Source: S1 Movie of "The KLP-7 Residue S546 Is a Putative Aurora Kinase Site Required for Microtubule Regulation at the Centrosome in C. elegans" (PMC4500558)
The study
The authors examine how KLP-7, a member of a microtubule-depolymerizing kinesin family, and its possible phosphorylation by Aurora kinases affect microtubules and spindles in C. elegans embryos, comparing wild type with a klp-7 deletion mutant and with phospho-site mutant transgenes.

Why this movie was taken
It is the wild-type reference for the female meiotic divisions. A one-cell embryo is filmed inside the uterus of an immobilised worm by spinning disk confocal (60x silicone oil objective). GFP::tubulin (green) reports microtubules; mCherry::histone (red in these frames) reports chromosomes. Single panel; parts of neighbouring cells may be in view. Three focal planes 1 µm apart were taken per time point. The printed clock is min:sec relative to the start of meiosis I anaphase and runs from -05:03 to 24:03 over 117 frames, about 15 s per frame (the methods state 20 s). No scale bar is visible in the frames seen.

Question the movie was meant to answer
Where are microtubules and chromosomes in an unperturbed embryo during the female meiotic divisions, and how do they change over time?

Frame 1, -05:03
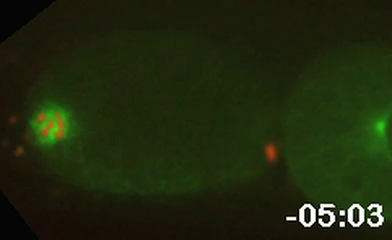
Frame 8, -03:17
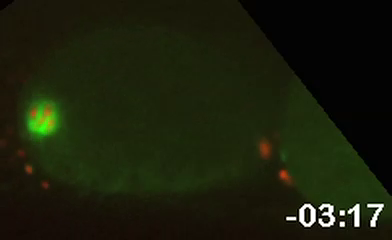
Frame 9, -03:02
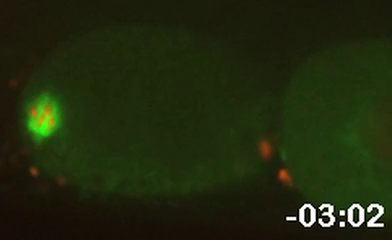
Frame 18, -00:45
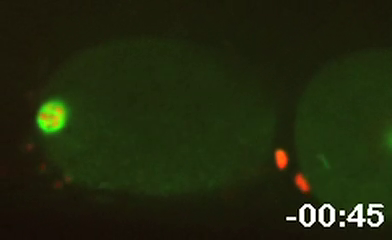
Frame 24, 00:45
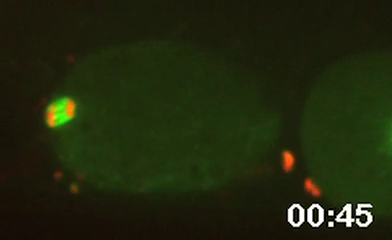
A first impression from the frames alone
A short tubulin rod seems to leave the polar-body site and reach the centrosome within about a minute. Frames: a short tubulin streak lies at the neighbour's edge beside its polar bodies near -03:17. A compact spot is there at -01:00. At -00:45 the spot is gone and a separate rod lies deeper in the cytoplasm. The earlier notes place a rod beside the centrosome at about -00:30 and lose it after 00:00. Established knowledge: meiotic microtubules are normally disassembled at meiotic exit, and dynein can carry cargo along astral microtubules toward a centrosome. Inference: a stable, non-centrosomal bundle, perhaps left from the meiosis II central spindle, survives until the embryo's first mitosis and is then captured and reeled in. The background does not mention this. Spot and rod could be different objects crossing the three imaged planes.

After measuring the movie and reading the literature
A tubulin rod jumps to the centrosome
In one worm embryo (1 of 1 that could be followed) nearing its first division, a bright scrap of tubulin beside the second polar body disappeared just as a 3-micrometre tubulin rod appeared inside the cell and, within about 30 seconds, reached the nearest centrosome.

First the limits. This is one event in one wild-type embryo. No repeat was possible: of three other movies opened, two lack a general tubulin marker and the third, a klp-7 mutant, shows a speck that stays at the polar bodies. Motor, flow, midzone and membrane tests could not be run, so mechanism and origin are untested.

What is seen is real. The neighbour in S1 is a one-cell embryo approaching its first mitosis; about five minutes later a large mitotic aster fills that half of the cell. A thin tubulin streak lies between its polar bodies in frames 2 and 5-11, though it nearly vanishes in frame 10. After a focus gap, a bright compact spot sits on the cytoplasmic side of the second polar body for three frames.

Between frames 17 and 18 the spot vanishes. Green at its site drops from 118-134 to 56 and stays at background through frame 30 with the polar body in view. In frame 18 one straight rod, about 3 um long, lies free in the cytoplasm. In frame 19 it is at the aster edge, 8.6 um further on in 15 s; it remains there in frame 21 and is then lost. A census finds one isolated object at a time in frames 15-19 and 21, and none in the in-focus frames around them. One moving object is therefore more likely (about 80%) than two.

Evidence against must stand beside this. Integrated signal is similar by one method (2670 to 1752-2165) but falls up to 55% by another (2554 to 1158). The rod is nearly broadside to its path in frame 18, and does not advance after frame 19. The aster-edge brightness rises and then falls again. Flow could carry a loose rod, so dynein is no better than about even.

The origin is also open. The target embryo keeps a faint elongated tubulin patch on the embryo side of its second polar body to 20:19, which suggests a meiosis II remnant, but its fate was not followed. New assembly or a phagocytosed midbody remain possible.

The source paper's text passages, Fig 1 and Fig 2 do not report it, and the S1 stills crop the neighbour out. The nearest opened paper concerns midbody release and phagocytosis. What is left as new is the arrival of a tubulin rod from the polar-body site at the first mitotic centrosome, seen once. Full-depth tubulin imaging from meiosis II to first metaphase in many embryos would settle frequency and origin.

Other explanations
1. Two unrelated objects crossing the imaged planes (about 15%). For: three planes, focus changes in frames 11-15, signal drop by one method. Against: exact hand-over, one object per frame, vacated site stays empty to frame 30.
2. A detached astral microtubule bundle near the aster explains frames 18-21 (about 5%). For: astral fibres are seen later. Against: in frame 18 the rod is about 10 um from the aster, oblique to the radial direction, with no signal between.
3. A midbody or polar-body fragment in a phagosome moving to the centrosome (about 20%; shares the movement). For: C. elegans midbodies are released and phagocytosed (PMC5087666). Against: a straight 3 um rod is unlike a round phagosome; whole second polar bodies are internalised about 5 min after the 4-cell stage (PMC11581207). Not excluded without a membrane marker.
4. Tubulin newly assembled at the polar-body site in early mitosis (about 20%). For: spot brighter in frames 15-17 than most of the earlier streak, and the streak nearly absent in frame 10. Against: focus differs; a streak is present from frame 2.
5. Cytoplasmic flow carrying a loose rod (about 25%). For: rod broadside to its path in frame 18; flows exist at this stage (established knowledge). Against: it ends beside the aster and stays there; flow was not measured.
6. Display or splice artefact (under 3%): no duplicated frames. Rivals 3-5 can overlap with the same-object claim.

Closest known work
Nearest opened: PMC5087666 (by keyword): C. elegans midbodies are released, phagocytosed and degraded. Same: a division remnant has a fate in the early embryo. Differs: mitotic midbodies, NMY-2 marker. Left as new: a tubulin rod from the second polar-body site arriving at the first mitotic centrosome, seen once.
PMC11581207 (opened): second polar body engulfed about 5 min after the 4-cell stage; differs in cargo and time.
PMC8896832 (opened): dynein moves microtubules in the fly ovary, about 140 nm/s; differs in system, cortical dynein, no centrosome.
PMC11288632 (opened): meiotic spindle captures sperm contents when katanin, or KLP-7 plus ATX-2, is lost; differs in direction and stage.
PMC7571700 (opened) and PMC4154684 (opened): polar-body extrusion and polarity; no such remnant in the passages found.
PMC7760350 (abstract only): ascidian first polar-body midbody remnant directs the second polar-body site; it stays at the cortex.
PMC5552355 (abstract only): dynactin and dynein-mediated organelle transport in centration; a plausible motor only.

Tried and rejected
The first detector picked up the printed clock and the splice edge in frame 8; those hits were discarded, and box-limited measurements used. A check's segments also merged spot with neighbouring structures in frames 11 and 15-18. Continuity of the early streak with the spot was tested and is not shown: lower, unsteady signal and a focus gap. Signal conservation was measured two ways and holds only in one (about 35% against up to 55% fall). Aster brightening as a trigger was dropped because the brightness falls again after frame 21. S2 gave no repeat. Ten searches found no matching report; many relevant papers are outside the open set.

